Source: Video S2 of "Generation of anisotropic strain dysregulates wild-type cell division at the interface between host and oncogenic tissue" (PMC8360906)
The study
The authors make a cluster of oncogene-expressing cells (kRasV12 or cMYC) inside the otherwise normal animal cap epithelium of living Xenopus laevis embryos, and examine mechanics, cell shape and cell division in the cluster and in the surrounding wild-type tissue.

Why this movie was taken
It is part of the basic description of the early-stage carcinoma model, here for cMYC. Embryos received cherry-histone H2B and BFP-CAAX mRNA at the 2-cell stage; one cell was injected with GFP-cMYC mRNA at the 32-cell stage. This embryo is at stage 10 (early gastrula). Green: GFP-cMYC, marking the cluster; red: cherry-H2B, nuclei; blue: BFP-CAAX, cell edges. Green and red together look yellow. Single panel; according to the methods, a confocal maximum intensity projection (20x dipping lens, slices about 5 µm apart). One frame per minute, clock printed, 0 to 45 min. No scale bar.

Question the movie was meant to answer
What do the superficial cells in and around a cMYC cluster do over this time, and is there any sign of apoptosis among them?

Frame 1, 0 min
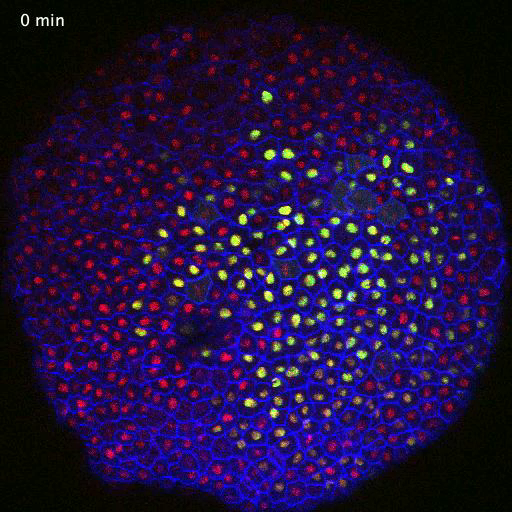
This is the animal cap of an early gastrula, whose superficial cells form a tight, junction-sealed epithelium over deeper cells. In normal Xenopus development this sheet spreads by epiboly while its cells keep dividing, so it must change shape without losing its barrier. The experiment asks how it behaves when the descendants of one 32-cell blastomere carry extra cMYC, a transcription factor that drives growth and proliferation and, in other contexts, can trigger apoptosis.

The sheet is continuous now, with BFP-CAAX outlining closely packed polygonal cells inside and outside the cluster. Most GFP-cMYC coincides with H2B, as expected for a nuclear protein, and its level varies between cells. The clone is broad and loose-edged, with unlabelled nuclei interspersed, so oncogenic and wild-type cells are direct neighbours.

Several large cells in and around the cluster instead hold faint GFP throughout their cytoplasm. They are probably in mitosis, when nuclear envelope breakdown releases cMYC, and later frames can test this. Closely paired bright nuclei may be recent daughters. I see no clear nuclear fragmentation or cell expulsion; the dim patch at the cluster's edge could be pigment or a surface dip, and one frame cannot exclude apoptosis.

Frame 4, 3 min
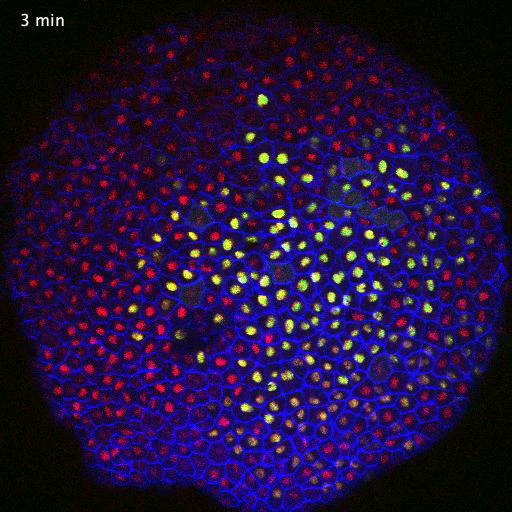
Three neighbouring cells on one side of the cluster are passing through cytokinesis in sequence, which supports the earlier reading that diffuse GFP-cMYC marks mitosis. The first was already pinched into two lobes at 0 min and is two cells by 1 min. The second, single at 0 min, is partitioned by a BFP-CAAX boundary by about 2 min, and the third is elongated and furrowing now. The smaller paired cells still touch. Their GFP is still diffuse, so cMYC has probably not yet been reimported into re-forming nuclei.

Their near-coincident timing suggests closely related cells that keep partly matched cycles, as is common in early Xenopus clones; whether cMYC contributes cannot be judged here. Other diffuse-GFP cells, including one nearer the cluster's centre with H2B inside, stay undivided, so they are probably at earlier mitotic stages.

The sheet stays closed around these divisions, as expected if junctions are maintained through cytokinesis. I see no clear fragmentation or expulsion. Nuclei at the edge of the dim patch brighten as the sheet slides past it, so the patch probably shades cells rather than marking lost ones.

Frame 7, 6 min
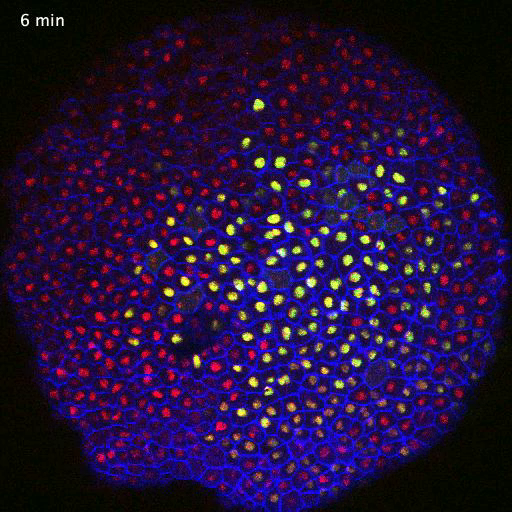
Cells of the cMYC clone keep passing through mitosis one by one. Beside the cells that divided first, the furrowing third cell becomes a touching pair by 4 min, and the elongated cell next to that group is split by a BFP-CAAX boundary by 5-6 min. Their daughters' GFP-cMYC remains diffuse, so reimport probably takes longer than these few minutes.

On the opposite flank, a cell at the clone's edge newly fills with diffuse GFP by 5 min, which probably marks nuclear envelope breakdown. The large central cell remains undivided, so diffuse GFP can precede division by at least six minutes.

A large unlabelled neighbour near the clone's margin gathers its H2B into a sharp bar at 4-6 min, as at metaphase, so wild-type cells are probably dividing too.

One nucleus near the centre dims to a smear by 5 min. Its H2B and GFP fall together, to about a third, as it drifts under a small dark spot that stays still while the sheet moves. Shading therefore explains the loss better than mitosis or death.

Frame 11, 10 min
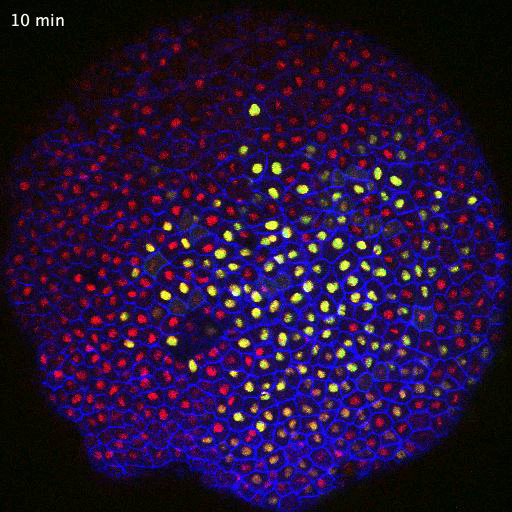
The clone's rounded, mitotic cells are completing cytokinesis, the strongest support so far for reading diffuse GFP-cMYC as mitosis. The cell beside the dim patch elongates and pinches at 7 min, and by 8 min a BFP-CAAX boundary separates two daughters. The large cell on the far flank splits at about the same time. The central cell, diffuse since 0 min, divides last, by 10 min, so it held released cMYC for at least nine minutes while cleavage itself took only a minute or two. The wait probably reflects spindle assembly and chromosome alignment.

Each pair stays side by side in the surface, adding cells without opening the sheet. Some earlier daughters show faint nuclear GFP from about 6-8 min, suggesting cMYC reimport is starting some five minutes after cleavage. A cell at the far edge newly fills with diffuse GFP by 7 min, so entry into mitosis remains staggered.

The unlabelled cell that held a plate at 6 min separates its H2B into two masses by 8 min, and they lie at opposite ends at 10 min. Wild-type cells are therefore dividing beside the clone.

The central nucleus that dimmed at 5-6 min is bright again by 9-10 min, confirming that it was shaded and intact. One crescent-shaped nucleus persists unchanged, with no extrusion.

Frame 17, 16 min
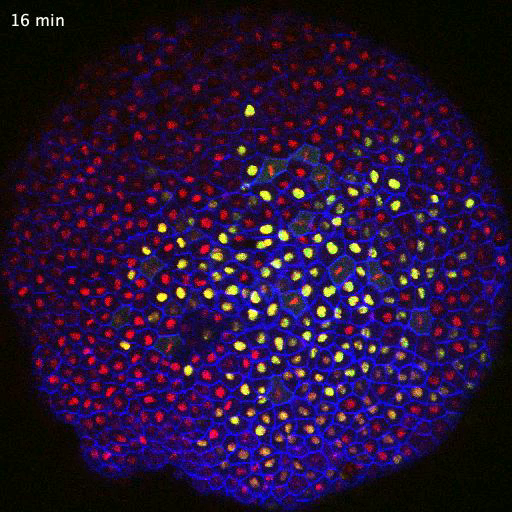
A further group of clone cells enters mitosis, and this time the step that earlier notes could only infer is visible. Cells with compact nuclear GFP-cMYC lose it to the cytoplasm within about one or two minutes, as expected at nuclear envelope breakdown, while H2B stays on the chromatin and narrows to a bar, probably the metaphase plate. At least five cells do this by about 12 min, one beside the dim patch and others spread across the clone, and by 14-15 min a more central cell and one of a bright pair at the clone's margin follow.

These cells also occupy a broader area of the surface, consistent with mitotic rounding. Most still hold a plate at 16 min, so the slow phase again precedes cleavage. Among earlier daughters, cytoplasmic GFP fades and nuclear signal climbs, supporting reimport.

A membrane-rich speck, later also GFP-positive, appears near the clone's margin at 10-11 min, beside the unlabelled cell just as it cleaves, and persists as two small lobes. It could be membrane left from that division, such as a cytokinetic bridge, or debris. I see no nucleus breaking up and no cell being expelled there.

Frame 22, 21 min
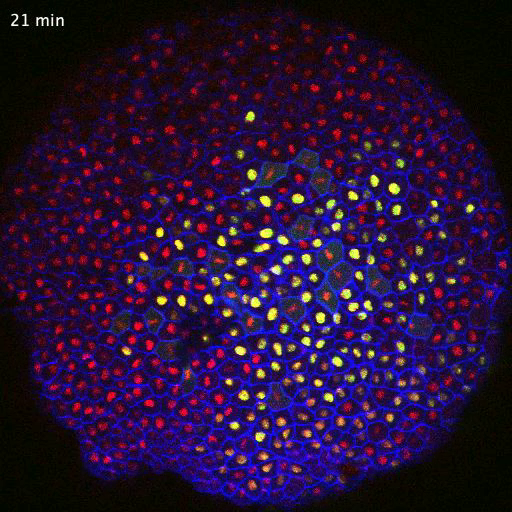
A larger wave of clone cells enters mitosis while few leave it. At least seven cells switch from compact nuclear to diffuse cytoplasmic GFP-cMYC between about 18 and 21 min. Two of them flank a central cell in mitosis since 12 min, making a contiguous trio, and the others lie around the dim patch and on its side of the clone. As neighbours, they are probably close kin with partly matched cycles, although some cells beside them stay in interphase.

Several cells that had plates at 16 min still hold H2B as a bar, so they probably await chromosome alignment and checkpoint release. The flank cell that entered at 5 min separates its chromatids at 17 min, about twelve minutes later, and becomes a pair by 20-21 min. An unlabelled cell on the opposite flank loses a sharp plate at 18 min and moves its H2B to opposite ends by 20 min, so wild-type division continues too. The sheet stays closed.

Inside the dim patch, a tiny spot positive for both GFP and H2B sharpens from 17 min and persists. It sits where a fully bright nucleus dimmed from about 5 min as the sheet slid under the patch, which itself stays still. It is probably part of that intact nucleus seen through a gap in a shadow, rather than a condensed, dying one, and I see no fragmentation or extrusion.

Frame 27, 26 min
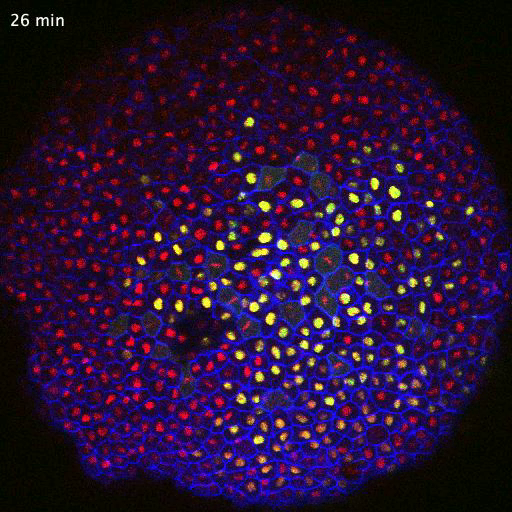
Clone cells that entered mitosis first are now leaving metaphase, in roughly the order they entered, while few new ones enter. In the contiguous trio, the middle cell separates its H2B plate at about 23 min, eleven minutes after releasing cMYC, and by 26 min it is elongated with chromatin toward both ends. Its two partners entered six or seven minutes later and still hold compact plates, so the stagger at entry carries through. Other cells that entered at 12-14 min also lose their plates at about 24-25 min, as expected at anaphase. The cell on the far flank that entered at 7 min is two cells by about 23-24 min.

One new entrant, farther into the clone, releases nuclear GFP by about 22 min and has an H2B bar within a minute or so, again showing fast entry before a longer metaphase.

The unlabelled flank cell cleaves by 22-23 min, and a small membrane-rich speck appears on the boundary between its daughters. This resembles the speck beside the earlier wild-type division and favours a remnant of cytokinesis. In a zebrafish surface epithelium, dividing cells likewise stay joined by transient apical bridges (PMC8034978).

The tiny spot in the dim patch broadens into a faint nucleus-like signal, as expected of an intact nucleus emerging from shade. I see no fragmentation or extrusion.

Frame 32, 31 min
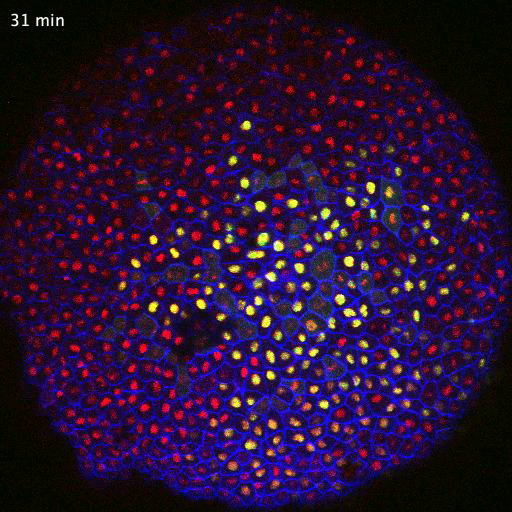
The clone's backlog of metaphase cells is clearing through cytokinesis. The trio's middle cell is two daughters with small, compact H2B signals by 27-28 min, about four minutes after its chromatids separated. A nearby central cell partitions by about 29 min and another by 30 min, and several cells on the clone's flanks also become touching pairs.

The trio's upper and lower cells keep their plates until about 30 min, and at 31 min the H2B of both broadens, probably at anaphase onset. That is about twelve minutes after they released cMYC, close to the eleven taken by the middle cell. Time from entry to anaphase therefore looks nearly constant among these neighbours, as if each spindle takes a similar time to satisfy its checkpoint.

Two adjacent cells with very bright nuclear cMYC release it within a minute of each other by 31 min, while GFP lingers over their chromatin. High cMYC therefore does not prevent mitotic entry here.

The faint nucleus in the dim patch loses its compact GFP again at 30-31 min without visible fragments. Renewed shading or release of cMYC at mitotic entry could explain this. I see no extrusion, and the sheet stays closed.

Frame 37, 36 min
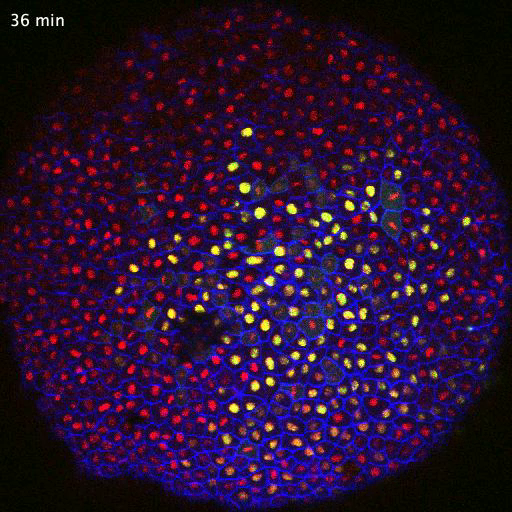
New mitoses begin across the clone while the last of the previous wave finishes. The adjacent pair that released cMYC by 31 min has now cleared GFP from its chromatin and gathered its H2B into sharp bars, as expected of metaphase plates. A centrally placed cell with some of the brightest nuclear cMYC loses it to the cytoplasm from 32 min and condenses its H2B by 34-35 min, again showing that high cMYC permits mitotic entry. A bright cell beside the former trio does the same from 31 min and, by 35-36 min, so does one beside the dim patch.

The trio's upper and lower cells, whose plates broadened at 31 min, show two H2B masses each at 32-33 min and become touching pairs by about 35 min, which confirms anaphase. Among earlier daughters, faint round nuclei with some cMYC return, probably as envelopes re-form and nuclear import resumes.

At the edge of the dim patch, the nucleus that faded at 30-31 min is replaced by GFP spread through its cell, with a faint H2B streak at 35 min. The cell thought earlier to be possibly dying has therefore probably entered mitosis. I see no fragmentation or extrusion.

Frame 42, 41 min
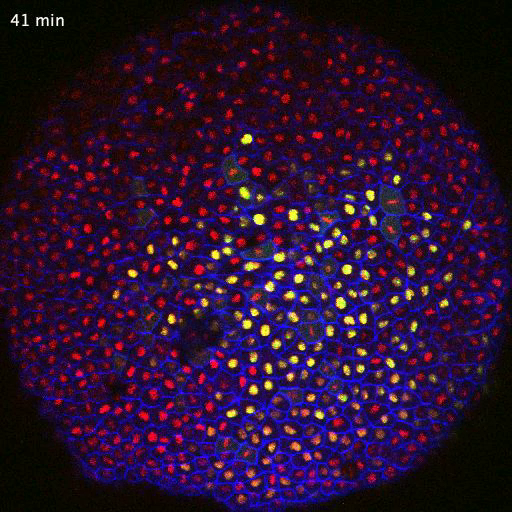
Mitotic entry continues to be staggered across the cMYC clone, with several cells now held at metaphase. A bright cell at its far edge keeps nuclear GFP-cMYC until 37 min, dims at 38 and has it throughout the cytoplasm by 39. A second strongly expressing cell, nearer the centre, follows by about 39-40 min, and others enter beside existing mitoses. H2B soon condenses into bars, again matching nuclear envelope breakdown.

The adjacent pair that entered by 31 min still shows bars at 41, as does the large central cell, so waiting at the plate remains the slow phase. This probably reflects chromosome alignment and the checkpoint. The two unlabelled cells seen dividing earlier are too few to say whether cMYC lengthens it. Daughters of earlier divisions regain small cMYC-positive nuclei, consistent with resumed import.

The speck on the wild-type daughters' boundary at the flank fades from 38 min without visible cell loss, as a transient cytokinetic remnant might. The other speck, near the clone's margin, persists as a compact dot positive for GFP and H2B. A small cell fragment cannot be excluded there, but neighbouring nuclei stay intact. I see no nuclear fragmentation or extrusion.

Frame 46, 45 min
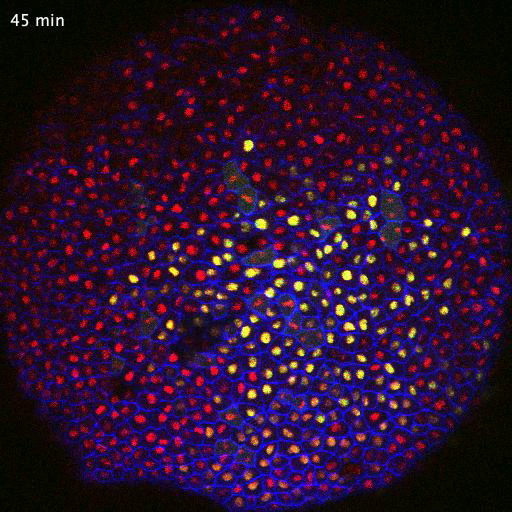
The cMYC clone is still cycling asynchronously as the movie ends, with some cells entering mitosis while others leave metaphase. At the far edge, a bright cell beside one already in mitosis loses nuclear GFP-cMYC to its cytoplasm within about a minute, by 42 min, and its H2B sharpens into a plate by 43-45 min. Near the centre, two more cells condense their H2B by 42-44 min, next to others already in mitosis.

Both cells of the adjacent pair that entered at 30-31 min separate their H2B into two masses at 43-45 min, and so does the large central cell that entered at 31 min. This is anaphase, reached twelve to thirteen minutes after entry, as in earlier cells. The elongated cell nearer the dim patch only loses its sharp plate. The cell at the patch's edge keeps diffuse GFP and gathers a compact H2B mass at one end, consistent with anaphase partly hidden by shade.

Over 45 minutes, superficial clone cells repeatedly round, divide and stay in a closed sheet. I saw no convincing fragmentation or extrusion, so dividing rather than dying is the visible response. The small GFP-positive speck near the clone's margin is still present and remains unexplained. Without a death marker, and with coarse optical slices, rare, deeper or later apoptosis cannot be excluded.

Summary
The animal cap's superficial cells form a closed epithelium that must keep its barrier while dividing. Here one clone carries extra cMYC, a transcription factor that promotes growth and proliferation, with wild-type cells interspersed. GFP-cMYC also works as a cell-cycle reporter. It is nuclear in interphase and spreads through the cytoplasm within one or two minutes of what is probably nuclear envelope breakdown, while H2B condenses into a bar.

Cells already in mitosis at 0 min divided by about 10 min, the central one last. At least five more entered by about 12 min and at least seven between 18 and 21 min. Those waves cleared by cytokinesis from about 23 to 35 min, and further cells entered from about 30 min to the end. Entry and cleavage were quick. In thirteen clone cells followed from cMYC release, anaphase came 11-13 minutes later, and a boundary usually about 3-5 minutes after that, where it was seen. Most of the wait was at the metaphase plate, probably for chromosome alignment and checkpoint release. Daughters stayed side by side in the sheet, and cMYC returned only gradually to their nuclei. No visible gap opened around them.

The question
Superficial clone cells enlarge at the surface, form H2B plates, divide and remain in the epithelium; division is the main visible behaviour. Diffuse GFP with plates at 21 and 36 min, and paired daughters at 10 and 31 min, show this best. Wild-type neighbours stay in the sheet, and two were followed from plate through anaphase to cleavage, at 6-11 and 17-23 min.

I saw no convincing nuclear fragmentation or cell expulsion from 0 to 45 min. The tiny spot in the dim patch at 21 min was a nucleus passing under a shadow, and its cell later probably entered mitosis. A small GFP-positive speck near the clone's margin, present from 10 min to the end, is the one object left ambiguous. The movie answers clearly for division and partly for apoptosis: with no death marker, coarse slices and 45 minutes, rare, early-stage or deeper death could be missed.

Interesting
First, nuclear cMYC returns slowly after division. In one daughter cleaved by 2 min, it was faint at 6-8 min and still climbing at about 25 min. Import may be slow, or cMYC may be degraded during mitosis. I am fairly sure of the delay, not its cause. Measuring total GFP per cell, alongside an inert nuclear GFP and a proteasome inhibitor, would separate these.

Second, neighbours often enter mitosis together, such as the trio's two outer cells at 18-19 min and the pair at 30-31 min, and then leave metaphase together. The trio's middle cell entered about seven minutes earlier and left about eight minutes earlier. Grouping is therefore probably set at entry, by shared lineage or mechanical influence, while mitosis itself runs to a nearly fixed time. The grouping is untested statistically. Lineage tracing, laser ablation of junctions and a checkpoint inhibitor could distinguish these.

Third, small membrane-rich specks appeared beside two wild-type cells just as they cleaved, at 10 and 23 min. One faded within about 20 minutes, the other stayed. Cytokinetic bridge remnants seem likelier than apoptotic bodies, with moderate confidence; a midbody marker and a caspase reporter would test it. The dim patch, by contrast, stays fixed while the sheet slides beneath it, and another dark spot moves against the tissue, so these are probably shadows of material above the embryo rather than cell behaviour.

